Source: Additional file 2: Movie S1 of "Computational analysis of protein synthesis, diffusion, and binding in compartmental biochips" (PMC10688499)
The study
The authors model and test small silicon compartments in which a protein is made without cells from DNA fixed to one spot on the surface, diffuses through the solution and is captured by molecular traps (antibody-based) on the surface.

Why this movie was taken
It is part of the experimental test of the model with different trap patterns. There are no cells. Three sealed wells (about 1000 x 200 µm, 2 µm high) hold cell-free reaction solution at 30 °C. The immobilised DNA codes for GFP and lies about 150 µm from the left end of each well. Grey level is GFP fluorescence, from both free and trap-bound GFP. The wells are stacked and differ in trap pattern: traps only near the DNA; traps spread evenly along the well; and about twice the trap-covered area of the second. This is presumably the order from top to bottom, but the caption does not say so. Widefield, 10x objective, one frame every 3 min, clock 0 to 183 min. Scale bar 100 µm. Whether brightness is rescaled between frames or wells is not stated.

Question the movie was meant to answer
How does GFP fluorescence change over time and along the well, and does this depend on the trap pattern?

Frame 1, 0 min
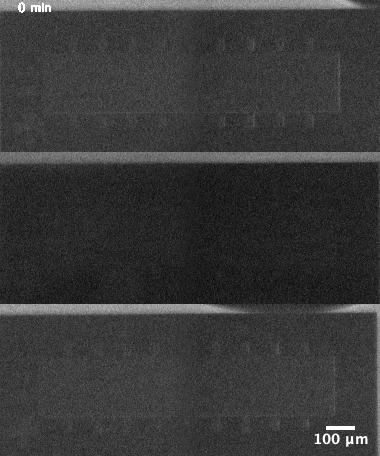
Each well is a cell-free expression reactor. RNA polymerase in the solution transcribes the immobilised GFP genes near the left end, ribosomes translate the mRNA, and each new GFP chain must fold and oxidise its chromophore before it fluoresces, so light lags synthesis by minutes. The mRNA also diffuses, so translation need not stay exactly at the DNA.

With a ceiling only 2 µm up, GFP should cross the depth in well under a second and meet surface antibodies repeatedly. Travelling the length of the well is far slower: at the few tens of µm²/s typical of GFP in such extracts, roughly hours. Unfilled traps should therefore hold protein back and delay its spread, until they saturate. Traps only near the DNA, spread evenly, or at doubled coverage should reshape that profile differently, which is what the experiment tests.

At 0 min no well shows GFP above background: there is no bright spot at the DNA end and no lit trap pattern. Faint wall outlines mark the upper and lower wells, while the middle one is indistinguishable from its surroundings. The slightly brighter left half extends beyond the wells, so it is probably uneven illumination rather than a GFP gradient. Expression has either not begun or not yet yielded detectable mature GFP.

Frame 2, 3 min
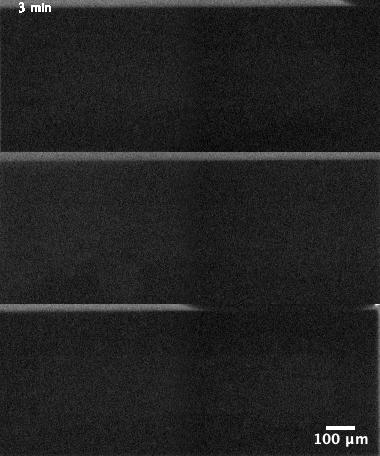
None of the three reactors has yet accumulated detectable mature GFP: no spot appears at the DNA end, no gradient runs along a well and no trap pattern lights up. Transcription and translation may already be under way, since nascent or unoxidised GFP is dark, but this frame cannot show it. Three minutes is well within the lag expected for making mRNA, translating it and maturing the chromophore. Empty traps are also dark, so the trap patterns cannot yet be compared.

The upper and lower wells have dimmed to about the level of the middle one, and their wall outlines have faded. The drop is even across each panel, outside the wells as well as inside, so it is not local loss or capture of GFP. A change in focus, illumination or display offset is the likely cause. The first frame is therefore a poor baseline for small early GFP gains.

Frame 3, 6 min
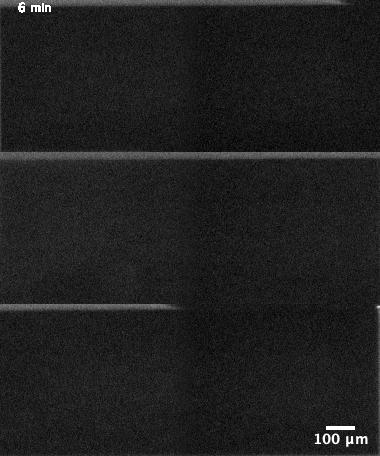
All three reactors are still in the dark lag: six minutes in, no GFP stands out from background at the DNA end, along any well or on the traps. The faint difference between the left and right halves runs through all three fields at the same position, outside the wells too, so it comes from the imaging and is not a protein gradient.

Any GFP made so far is probably too scarce or too immature to detect. If the antibodies recognise a tag or epitope that is exposed before the chromophore oxidises, they could already be catching dark GFP that lights up later in place. The first trap signal would then lag behind the first capture.

Signal at each DNA end matches the 3 min level to within noise, so nothing in the wells changed in this interval. The bright strips that retreat at the field edges look like borders left by image alignment and say nothing about the reaction.

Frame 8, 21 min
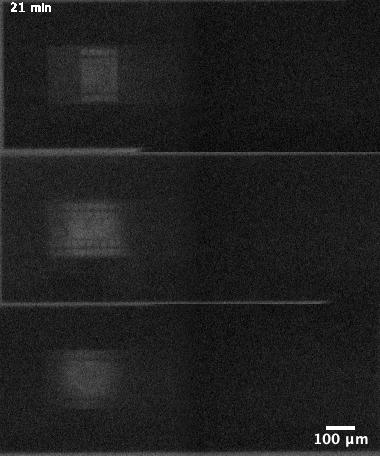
All three reactors leave the dark lag. Mature GFP is first clear near the DNA at about 12 min and rises through 21 min, so transcription, translation and chromophore maturation are now outpacing spread.

In the upper well a rounded patch turns into a straight-edged block across the well by the DNA. Diffusion alone would blur such edges, so this is probably antibody-bound GFP. Dimmer GFP already reaches the left end wall and extends right of the block, so some escapes capture. This fits traps only near the DNA, supporting the presumed order.

In the other two wells GFP fades gradually from the source while the patch widens, most compactly in the lower. Probably GFP binds the nearest traps first and reaches farther ones as more is made. Stronger hold-back by doubled coverage is plausible below, but the lower patch is also dimmer, so weaker expression could equally shrink what is visible.

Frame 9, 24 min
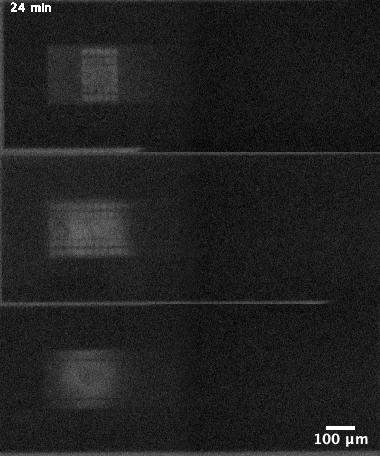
The reactors keep making GFP, and the trap layout now shows in how that protein spreads. In the middle well the lit region ends squarely at the left end wall, while its right edge has advanced only about 20 µm in 3 min. Free GFP on a related chip diffuses at about 67 µm²/s (PMC8023806), enough to spread roughly 150 µm in that time. A slow, fairly steep edge with a flatter interior therefore fits capture of GFP by traps at the edge. The interior still gains about 15% in these 3 min, so its traps are either not yet full or hold GFP that is still maturing.

In the lower well GFP also spreads, but less, and remains rounded with a soft margin. This still fits stronger capture, although lower output is not excluded.

The upper block keeps its borders and brightens by a similar fraction, so its traps are also still loading. Dim GFP beyond the block fades out about as far along as in the middle well, so local traps do not yet give a clear lead. The left pocket is probably lit by free or weakly adsorbed GFP held by the closed end.

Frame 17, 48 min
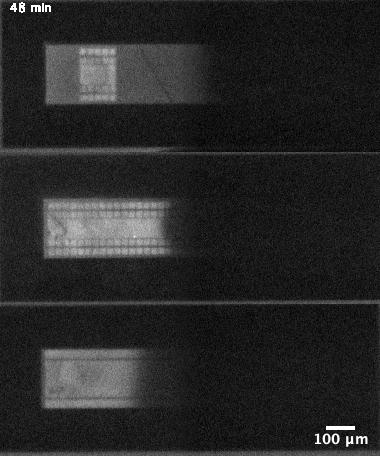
The DNA keeps GFP output ahead of local binding, so captured protein now fills each reactor outward as a slow front. In the middle well a bright plateau ends in a steep edge that advances steadily, about 5 µm/min. The plateau more than doubles in brightness meanwhile, so the front does not leave the traps at their final signal. Captured GFP may still be maturing in place, or weaker sites may fill more slowly behind the first ones.

This edge runs slightly ahead along the side walls, where traps form a grid with dark gaps. The lower front leads a little along its walls too, where the bands are continuous, so gaps in the grid are probably not the whole reason.

In the lower well GFP reaches the left wall by about 33 min and squares off too. Over the interval its right edge moves at about half the middle well's speed. Doubled coverage would do this, but saturated dense traps should look brighter, whereas the plateau is dimmer and the well holds only about two-thirds of the middle well's GFP signal. Weaker expression is at least part of the reason.

The upper block brightens nearly threefold. Beyond it, dim GFP has reached farther than in the other wells since about 33 min and forms a plateau with an advancing edge, crossed by a dark scratch-like line. That suggests weak surface adsorption, though illumination falloff may sharpen the edge.

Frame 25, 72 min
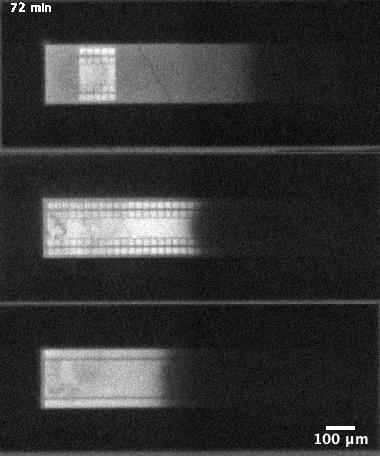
The immobilised DNA is still supplying new GFP, and in all three reactors this output both deepens the filled region and pushes its edge outward. The upper well gains GFP faster than in the previous interval. Its edge moves about 150 µm, near 6 µm/min, and keeps its steepness well beyond the illumination step, so that step did not create it. Its local traps still gain GFP but pass enough on to fill distant weak sites.

In the middle well the front slows to about 4 µm/min although the well's total still rises as fast, so each step probably takes more GFP to fill. The stretch behind the front overtakes the DNA region at about 63 min and is now brightest. It begins at a nearly fixed position, which suggests denser traps there, though bleaching of GFP captured earlier could contribute.

The lower front now nearly matches the middle one in speed, so the earlier half-speed difference is not a constant effect of doubled coverage. Both plateaus brighten behind their fronts on a steady dark background, so this is real filling or maturation rather than display scaling. At equal total GFP signal the lower front trails by only about 10%, so much of its lag comes from making less fluorescent GFP.

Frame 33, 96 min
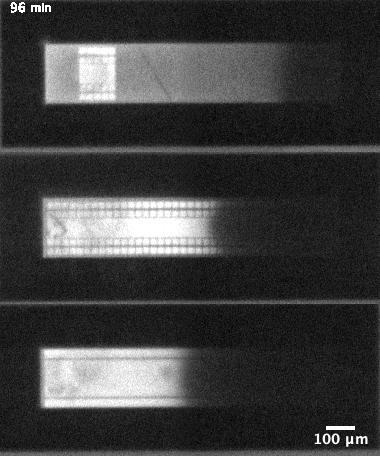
The reactors still make GFP, but net supply is now falling and captured protein spreads more slowly everywhere. Outside the upper trap block, where nothing is display-clipped, GFP signal accumulates about a third more slowly by 96 min than at its peak near 65 min. The upper edge advances about 115 µm (5 µm/min) and the middle and lower fronts about 70-75 µm each (3 µm/min), all roughly a fifth to a third slower than before. Waning expression, probably with longer diffusion through filled territory, accounts for a slowdown shared by all three wells.

The middle well's DNA end stops brightening at about 90 min, while the upper block and the lower plateau still gain. Dim GFP also runs ahead of the upper edge to the far wall by about 90 min, so some now passes the weak sites without binding.

The lower well narrows its brightness gap with the middle one, supporting gradual trap filling, although the middle's brightest stretch is now at display white. The lower front notches around a small spot near the midline, then straightens beyond it, leaving the spot dim. This is probably a patch with few working traps: GFP crosses it in solution but little binds there.

The middle well's brightest stretch still starts at the same place, favouring a fixed surface difference over bleaching.

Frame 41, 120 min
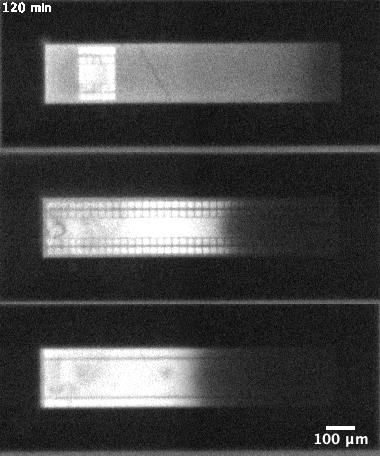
The reactors still deliver GFP to unfilled surface, but the fronts slow further. The middle and lower fronts each advance about 50 µm (2 µm/min), and the upper edge about 100 µm (4 µm/min). Net gain outside the upper trap block drops to under half its peak, which supports waning expression alongside longer diffusion paths. In the lower well, continued filling behind the front probably also takes up GFP, since its plateau clearly brightens. That plateau now reaches display white, as the middle one already did, so brightness can no longer rank their capacities.

The middle well's DNA end turns over, losing a few per cent from its level at about 95 min. The oldest captured GFP there is therefore lost, by bleaching or release, faster than new GFP replaces it.

GFP ahead of the fronts grows. The upper reactor's glow reaching its far end wall strengthens severalfold, and a fainter haze now outlines the other two to their far walls. The haze stops at the well walls, so it is GFP in the wells rather than scattered light: probably free GFP escaping capture, plus some weakly bound protein. The middle and lower edges soften as well, as expected if traps no longer catch GFP on first contact; ageing antibodies could do this.

The lower well's dim spot persists well behind the front, supporting a trap-poor patch rather than delayed filling.

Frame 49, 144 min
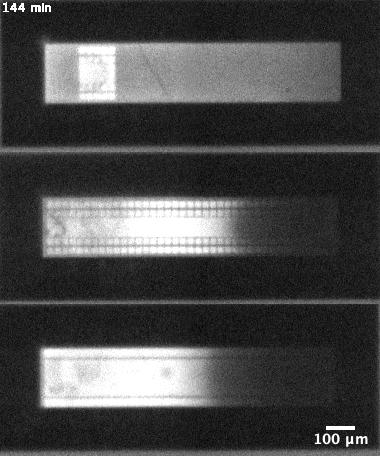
The upper reactor closes its last unfilled stretch: its edge approaches the far wall and then, from about 135 min, loses its steepness as the whole far end brightens. The result is not yet even, since GFP signal at the far wall is still only about half that of mid-well. The edge probably dissolves because the closed end keeps GFP from escaping and a rising pool fills the last sites together. The well's total still rises, but outside the block it gains only a little more than half as much as in the previous interval.

In the other two wells the traps still hold most GFP back, and the fronts advance only about 40 µm (1.5-2 µm/min). Both fronts broaden, the lower one into a dim shoulder, while the haze ahead brightens. This supports less complete first-contact capture, with slow exchange of bound GFP another possibility.

The middle well's DNA end greys further, and the upper well's left pocket passes its peak while mid-well scarcely brightens. Waning synthesis fits both, with GFP near the source draining toward the far end; bleaching of long-bound GFP could add to it.

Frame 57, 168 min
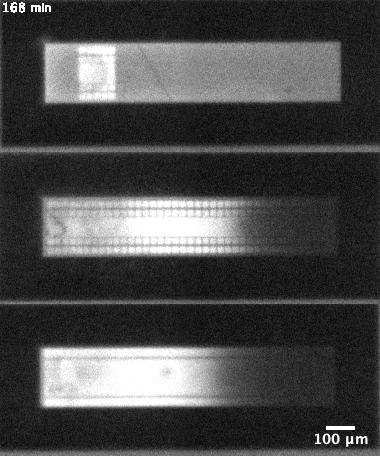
The reactors now mostly redistribute and retain GFP, with little sign of strong new supply: the upper well gains only about a ninth of what it did at its fastest over an equal interval. The middle and lower fronts advance only about 25-35 µm in 24 min (1-1.5 µm/min). The lower front spreads into a long gradient, while dim GFP ahead reaches the far wall of both wells more clearly. Traps there still catch much of the GFP but pass more onward.

Behind the fronts, the oldest territory loses signal: the DNA end greys further in the middle well and now slightly in the lower one, and the upper well's trap block loses some of its white interior. Waning synthesis would let free GFP near the DNA drain outward and stop offsetting bleaching or slow release of bound GFP. In the upper well even the trap-free left pocket dims while the far end rises by a third or more, so there mobile or weakly bound GFP is levelling out. Its glow is flatter, though the far end still trails mid-well.

Loss of early-captured signal now adds to the middle well's contrast between DNA end and brighter stretch. It cannot be the only cause, because that contrast appeared while the DNA end was still brightening.

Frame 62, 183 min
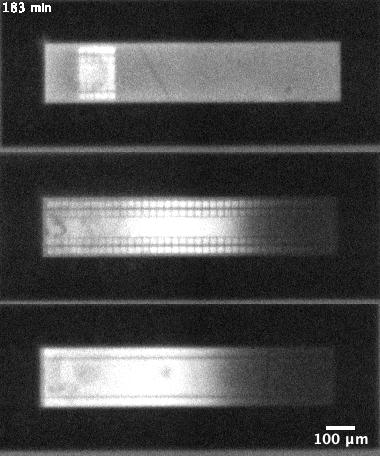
The two trap-lined reactors end the movie still spreading GFP, but slowly: the middle and lower fronts creep only about 10-20 µm in 15 min and stay broad. With weak supply, probably a little free or released GFP feeds the next unfilled traps, while some slips past as the dim glow reaching the far walls. The upper well keeps levelling: its far end gains about 10% while its left pocket loses a little, so only a shallow gradient remains outside the trap block.

Grey territory around the DNA persists and deepens slightly in the middle and lower wells, so fresh GFP is not visibly restoring it; bleaching and slow release remain inseparable here.

Overall, local traps let GFP reach the far wall in quantity, whereas distributed traps confine most of it behind a front. Doubled coverage has a smaller visible effect: the lower front ends roughly 630 µm from the left wall, against 680 µm in the middle. The lower well also lit up more weakly early on, so unequal expression, working-trap density or display saturation could mask the true capacity difference.

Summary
Each well couples GFP synthesis from fixed DNA to diffusion and surface capture. No mature GFP shows through 6 min; it is clear near the DNA from about 12 min, after the lag expected for transcription, translation and chromophore maturation. By 21 min the upper well fills a sharp-edged trap block, while the other two build graded patches around the source.

GFP output then exceeds local binding, and steep fronts move along the wells. Probably sites nearest the DNA bind first and new GFP binds farther out, yet the plateaus keep brightening long after the front passes. At 72 min the edges lie about 700, 510 and 410 µm from the left wall (upper, middle, lower). They then slow as supply wanes: outside the upper block, net GFP gain falls about sevenfold between 65 and 165 min. The upper edge dissolves into the far end by about 140 min, which keeps filling until the glow is nearly even at 183 min. The other two fronts broaden and end near 680 and 630 µm, with dim GFP ahead of them. Signal near the DNA declines from about 95 min in the middle well and slightly from about 140 min in the lower, so loss there outpaces supply.

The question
Partly answered. GFP fluorescence rises and spreads in every well, and its profile differs between them. At 21 min the upper well alone has a straight-edged block by the DNA. By 72 and 120 min its dim GFP runs far ahead, while the other wells confine GFP behind fronts, and by 183 min it glows almost evenly outside the block. If the wells follow the caption's order, distributed traps delay spread much more than local traps. Slower spread when antibodies deplete the protein cloud is also known from a related chip (PMC8023806).

The effect of doubled coverage is less clear. The lower front lags throughout, but that well held only two-thirds to three-quarters of the middle's GFP signal at 48-72 min. At equal total signal its front trails by only about 10%. Each pattern has one replicate, and plateaus clipped at white from about 84 min (middle) and 108-120 min (lower) prevent later comparison of bound amounts.

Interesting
1. The upper well shows a moving edge beyond its trap block (72, 120 min). Free diffusion should blur such an edge, so weak adsorption or stray antibody probably binds GFP there. Fairly confident. Repeat without antibody, vary surface blocking, and wash to see what stays.

2. Plateaus brighten severalfold after the steep front has passed, against a steady background. Captured GFP may mature in place, or weaker sites may fill later. In the middle well the DNA end is overtaken by the stretch beyond at about 63 min, while still brightening, so loss alone cannot explain its dimness; traps occupied by dark, truncated or misfolded GFP might. The pattern is clear, the cause uncertain. Wash in fresh mature GFP, image rarely, and stain total captured GFP with a second antibody.

3. The middle front's width nearly doubles between 72 and 183 min, with GFP ahead, and the lower front broadens too. Antibodies may lose activity in the extract, bound GFP may exchange, or trap density may fall along the well. Moderately confident that capture weakens. Pre-incubate traps in DNA-free extract, then measure binding and release of purified GFP by position.

